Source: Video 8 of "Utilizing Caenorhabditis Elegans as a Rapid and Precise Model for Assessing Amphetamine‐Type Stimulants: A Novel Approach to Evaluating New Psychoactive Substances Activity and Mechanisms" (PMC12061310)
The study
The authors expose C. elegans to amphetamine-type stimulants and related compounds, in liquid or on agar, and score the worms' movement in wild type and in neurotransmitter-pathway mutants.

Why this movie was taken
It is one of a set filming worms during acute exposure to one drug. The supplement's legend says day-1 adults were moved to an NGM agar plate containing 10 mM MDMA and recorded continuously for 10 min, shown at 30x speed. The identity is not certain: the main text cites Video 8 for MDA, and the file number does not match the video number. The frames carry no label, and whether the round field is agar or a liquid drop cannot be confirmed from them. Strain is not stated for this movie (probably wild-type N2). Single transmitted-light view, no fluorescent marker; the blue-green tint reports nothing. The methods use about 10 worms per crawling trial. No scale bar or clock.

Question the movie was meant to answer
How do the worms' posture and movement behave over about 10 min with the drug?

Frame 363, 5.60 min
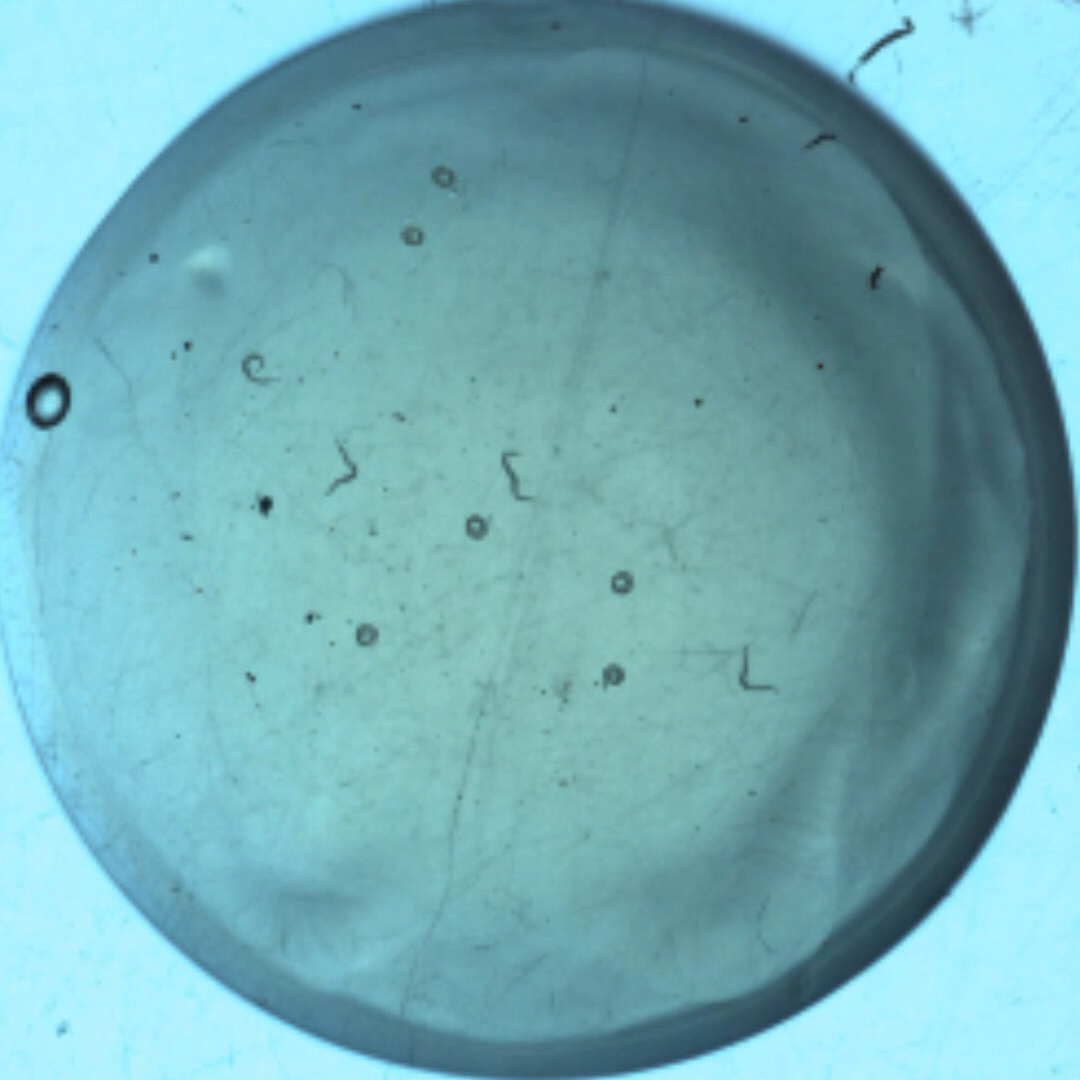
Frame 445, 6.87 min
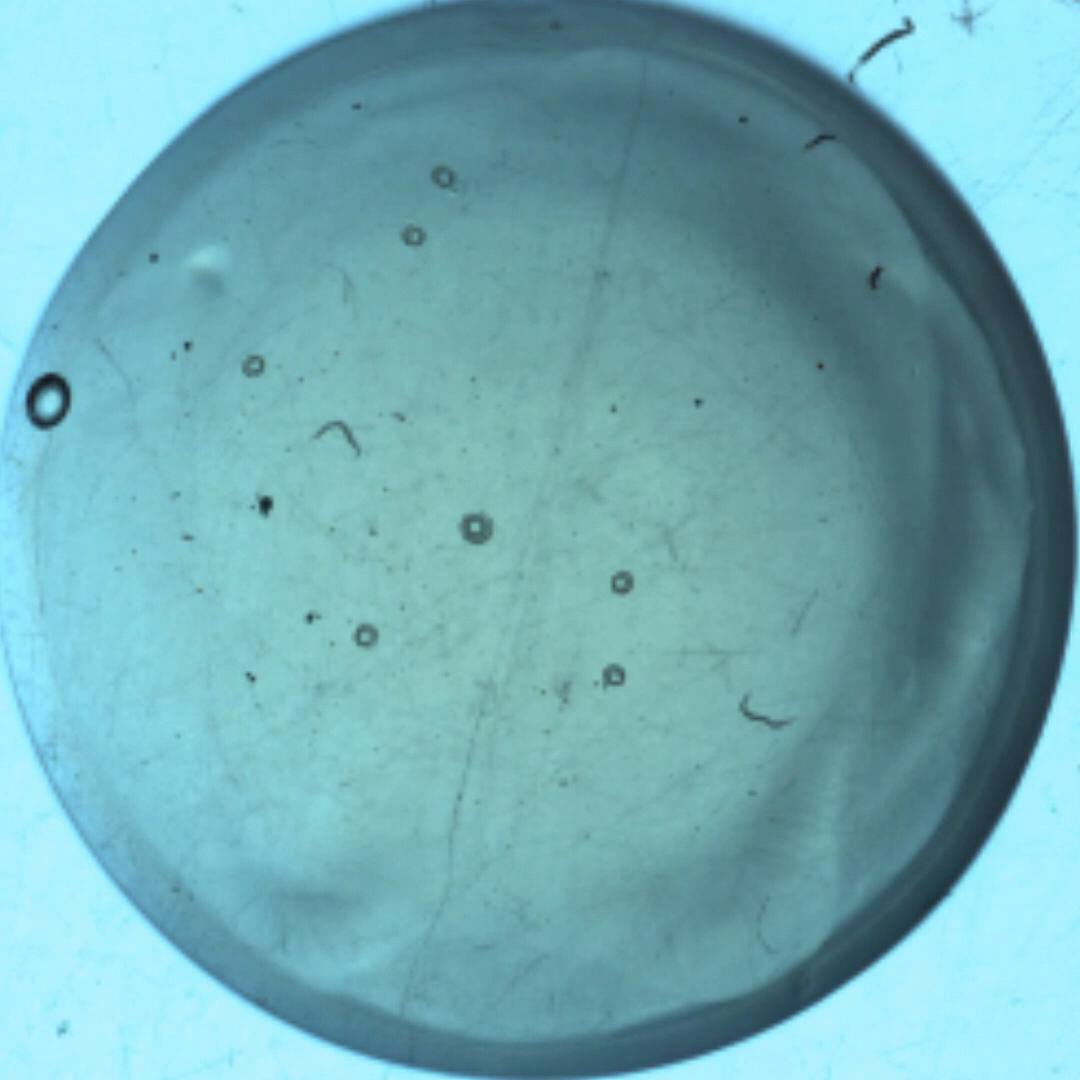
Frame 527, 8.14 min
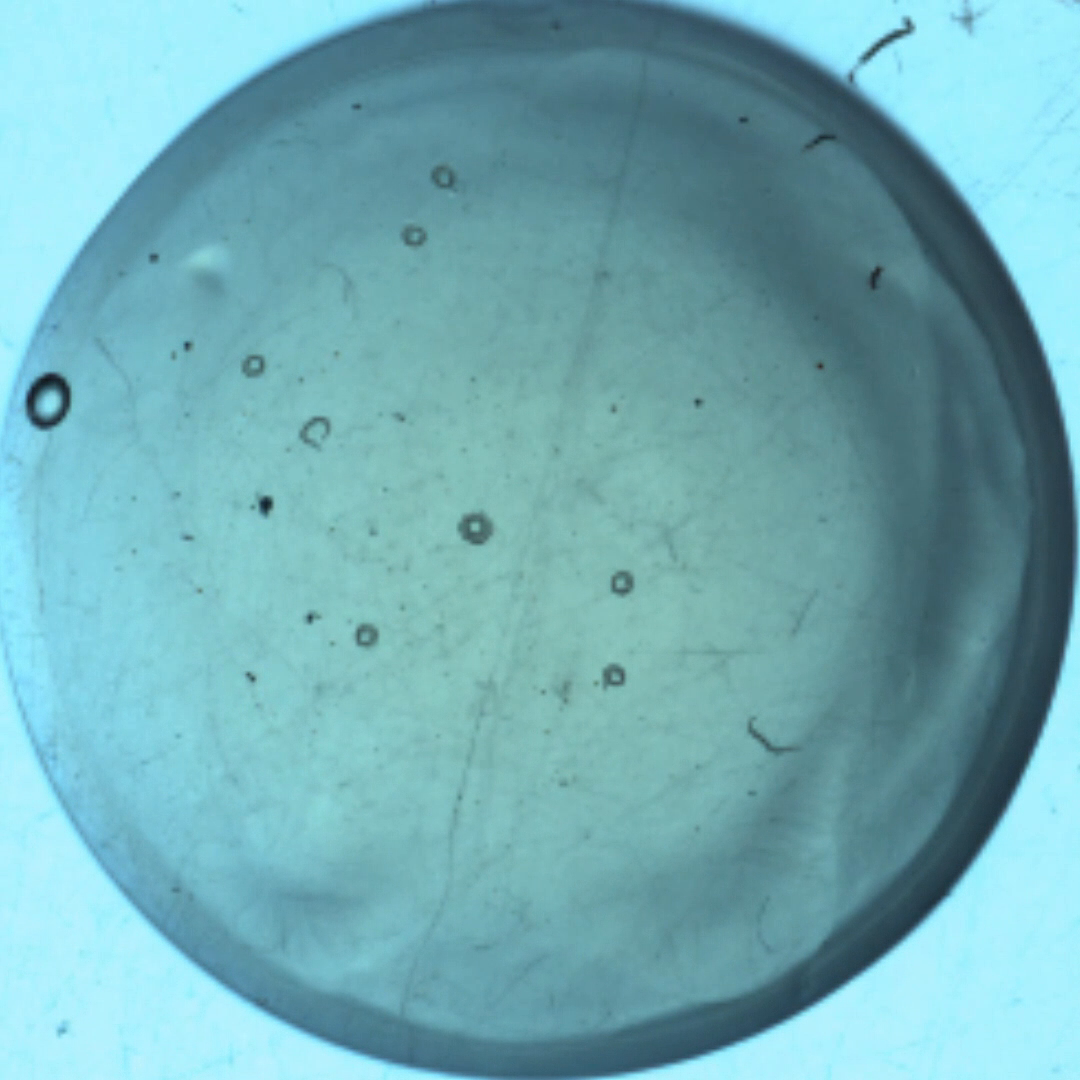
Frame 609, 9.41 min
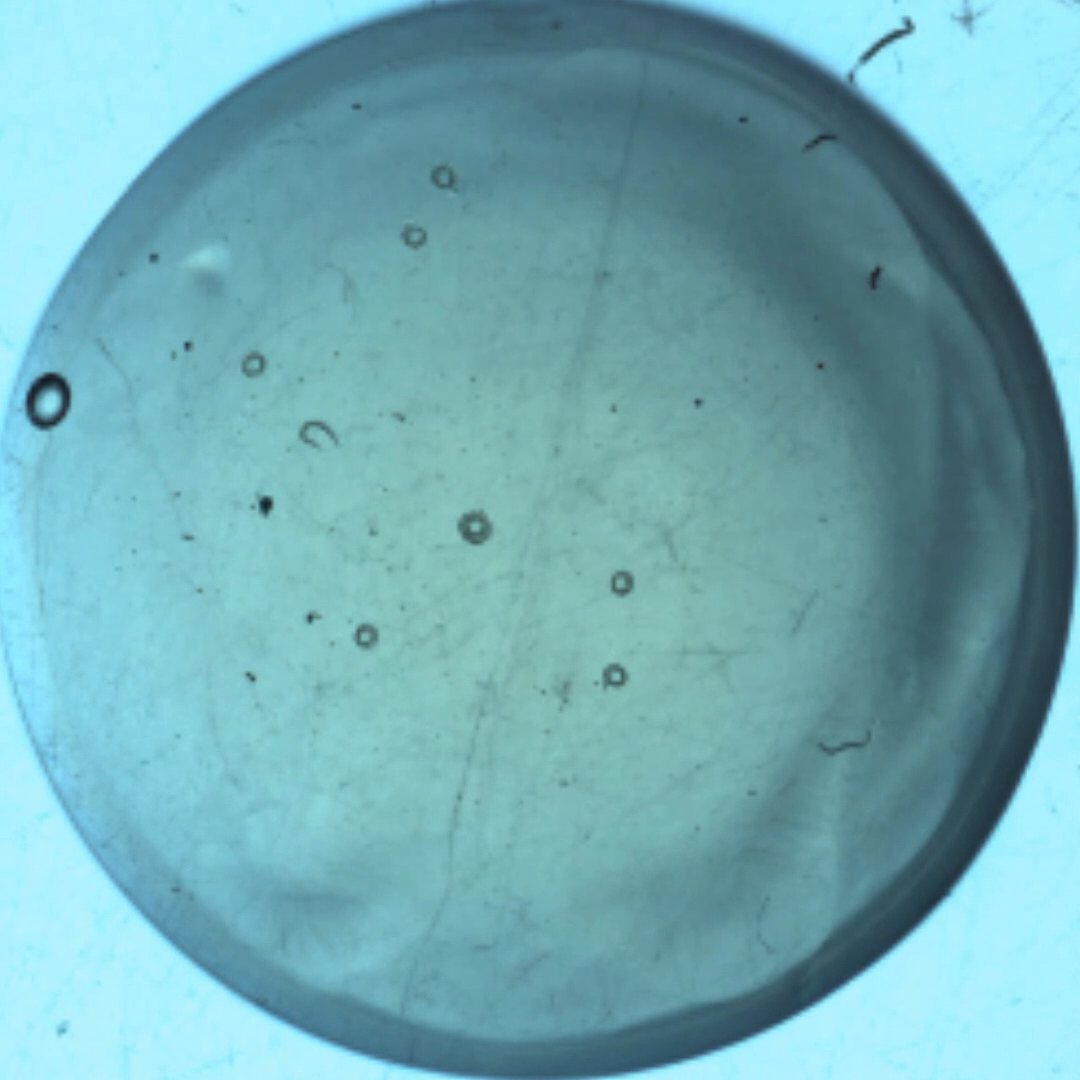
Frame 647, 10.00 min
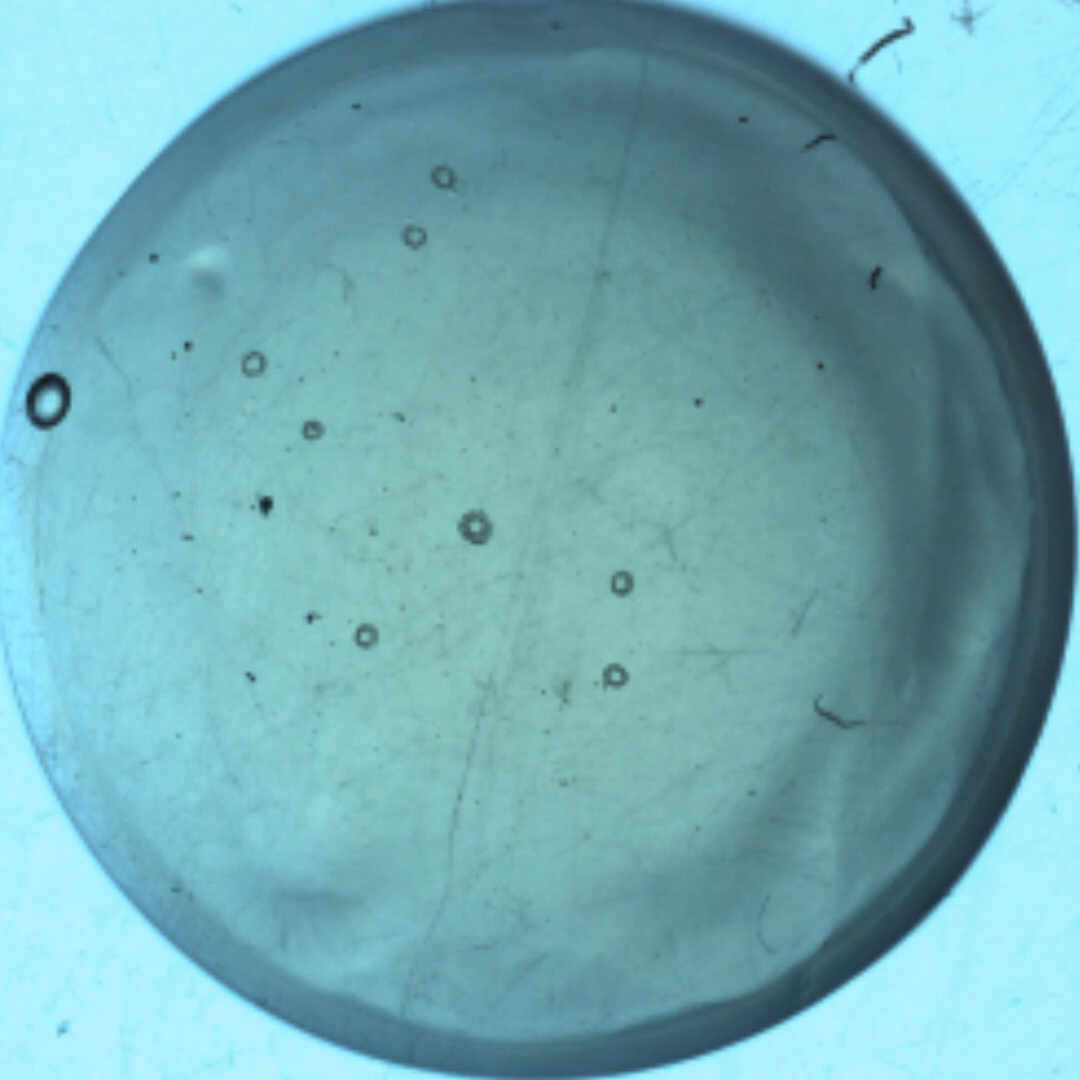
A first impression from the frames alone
Ninth worm parks in nearly the same heading and posture after each loop. Seen: in the views at 7.41, 7.99-8.14, 9.13 and 10.00 min, the worm lies in almost the same shallow bend, with the same axis and the same hooked end, although it made roughly full loops between them. The notes place rests of about 12-20 s at or near these times. The first two parking spots nearly coincide; the later two lie up to about a body length away, so heading and shape repeat better than place. The earlier rest near 6.5 min had a different heading. Inference: either a locomotor bout is a stereotyped unit of about one turn that stops at a fixed phase of the body wave, or stopping depends on heading relative to an outside cue such as a gradient, light, a slope or a film edge. The earlier notes record the rests but not their common heading. The sample is few rests in one animal, so chance is possible.

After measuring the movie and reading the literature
Circling worm keeps stopping facing the same way
The last worm still moving on the drug plate circled always in the same direction and, after 6 of 6 late loops, came to rest pointing within about 25 degrees of one direction, although it also paused at other headings in between.

This is one worm, and the test that would name the cause, rotating the plate, cannot be run on these files.

Most worms on this plate curl into tight coils and stop. The ninth, set down at about 3.8 min, never settles into a coil. It creeps head-first round and round, anticlockwise on screen, with pauses.

The first reader saw four late views in which it lay the same way. The full track bears this out. After 6 of 6 loops between 5.7 min and the end, the next rest pointed between -16 and -40 degrees, lower right on screen; with the starting rest, seven headings have an SD of 10 degrees. The worm was held nearly still for 6-20 s each time. The resting place drifted by up to 80 pixels, just over a body length. Cycle time varied from 24 to 61 s.

Several measurements cut the other way. One of the seven rests was too interrupted to pass the automatic detector. Four of 11 late rests faced other ways, one for 17 s, and an early rest faced the opposite way. The front third alone gives a looser spread, 31 degrees. Posture repeats only modestly: any left-curving frame looks similar, and body-wave phase is weakly clustered. 

Two explanations remain. Something outside may mark the direction, or a bout may be an internal unit of one turn (359 +/- 13 degrees). A fixed turn after every stop is contradicted: from stops further round, the worm turned only 286-317 degrees and still ended near the usual heading, against 337-374 from the usual heading. But if brief breaks belong to a bout, six cycles cannot separate the two (p 0.21). The direction is roughly outward toward the darker edge, which suggests a local slope, film, light or drug gradient. That is inference; radial and screen directions are confounded. A neighbouring circler turned about eight times without slowing at any heading, so a dish-wide cue is unlikely.

The pattern appeared in 0 of 3 other movies, of which only the METH film had comparable circlers (two).

The paper describes neck-locked, ventral-dorsal crawling and scores onset of paralysis; I did not see the image of Fig. S2. The nearest paper I opened reports continuous ventral circling in trp-1 trp-2 mutants. What is left as new is the repeated rest heading. I did not find it in a limited search.

So the observation is real in this animal and unreported as far as I found, but its cause, and whether the drug matters, are untested.

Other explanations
1. Internal one-turn unit (about 35%): a bout is about 360 deg, breaks included. For: 359 +/- 13 deg over 6 cycles despite variable duration; random-walk accumulation not rejected (von Neumann 1.55, p 0.21). Against: requires a mean very close to 360. The simpler version, a fixed turn after every stop, is contradicted (SD 34 deg), though the negative slope (-1.26) is expected whenever end headings are tight and does not itself prove a cue.
2. Fixed obstacle, groove or own old track (about 10%). For: two pairs of stops 6 px apart. Against: other steps 20-39 px; no fixed mark seen at the head tips by eye, not measured.
3. Chance or selective choice of rests (about 8%). For: one worm, post hoc windows, turn-shuffle p only 0.03 for all rests. Against: 6 of 6 loops.
4. Stop at a fixed body-wave phase (about 4%). For: shapes more alike than moving shapes. Against: phase R 0.59, n=7.
5. Spliced or repeated frames, sparse sampling (<1%). Against: continuous loops in every kept frame; inter-frame differences near 1.2 with no zeros.

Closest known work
Nearest: PMC6010301 (passages opened). trp-1 trp-2 double mutants or loss of SMDD neurons give continuous ventral circling. Same: one-sided circling while moving forward. Left as new: rests that recur at one heading, loop after loop.
PMC6736843 (passages opened): RIS activation stops locomotion and freezes posture. Same: a stop with posture held. Differs: optogenetic; no loop or heading rule.
PMC2834598 (passages opened) and PMC7478975 (abstract only): episodic swimming and rest in liquid. Same: alternating activity and rest. Differs: liquid; heading not reported in what was read.
PMC8439010 (passages opened): swimming worms align with gravity. Same: heading tied to an outside direction. Differs: free swimming in a column, no rests.
PMC12061310 (source, opened): abnormal crawling and paralysis only. Its reference on MDMA crawling was not found in the open library.

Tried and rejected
Sparse-sampling artefact: rejected by montage and track. Repeated or spliced frames: rejected. Fixed turn after every stop: contradicted. Random-walk test of a one-turn unit: inconclusive (p 0.21). Dish-wide heading cue: not seen in the 1 neighbouring circler. A cruder automatic re-track of the ninth worm flips head and tail before frame 445 and was not used for headings. The early-centre track begins on debris before that worm was placed, so its first 'rest' was discarded. The first attempt to track all movies at once gave no output and was split. Not run: plate rotation, replicate single worms, undrugged control, measured field centre.

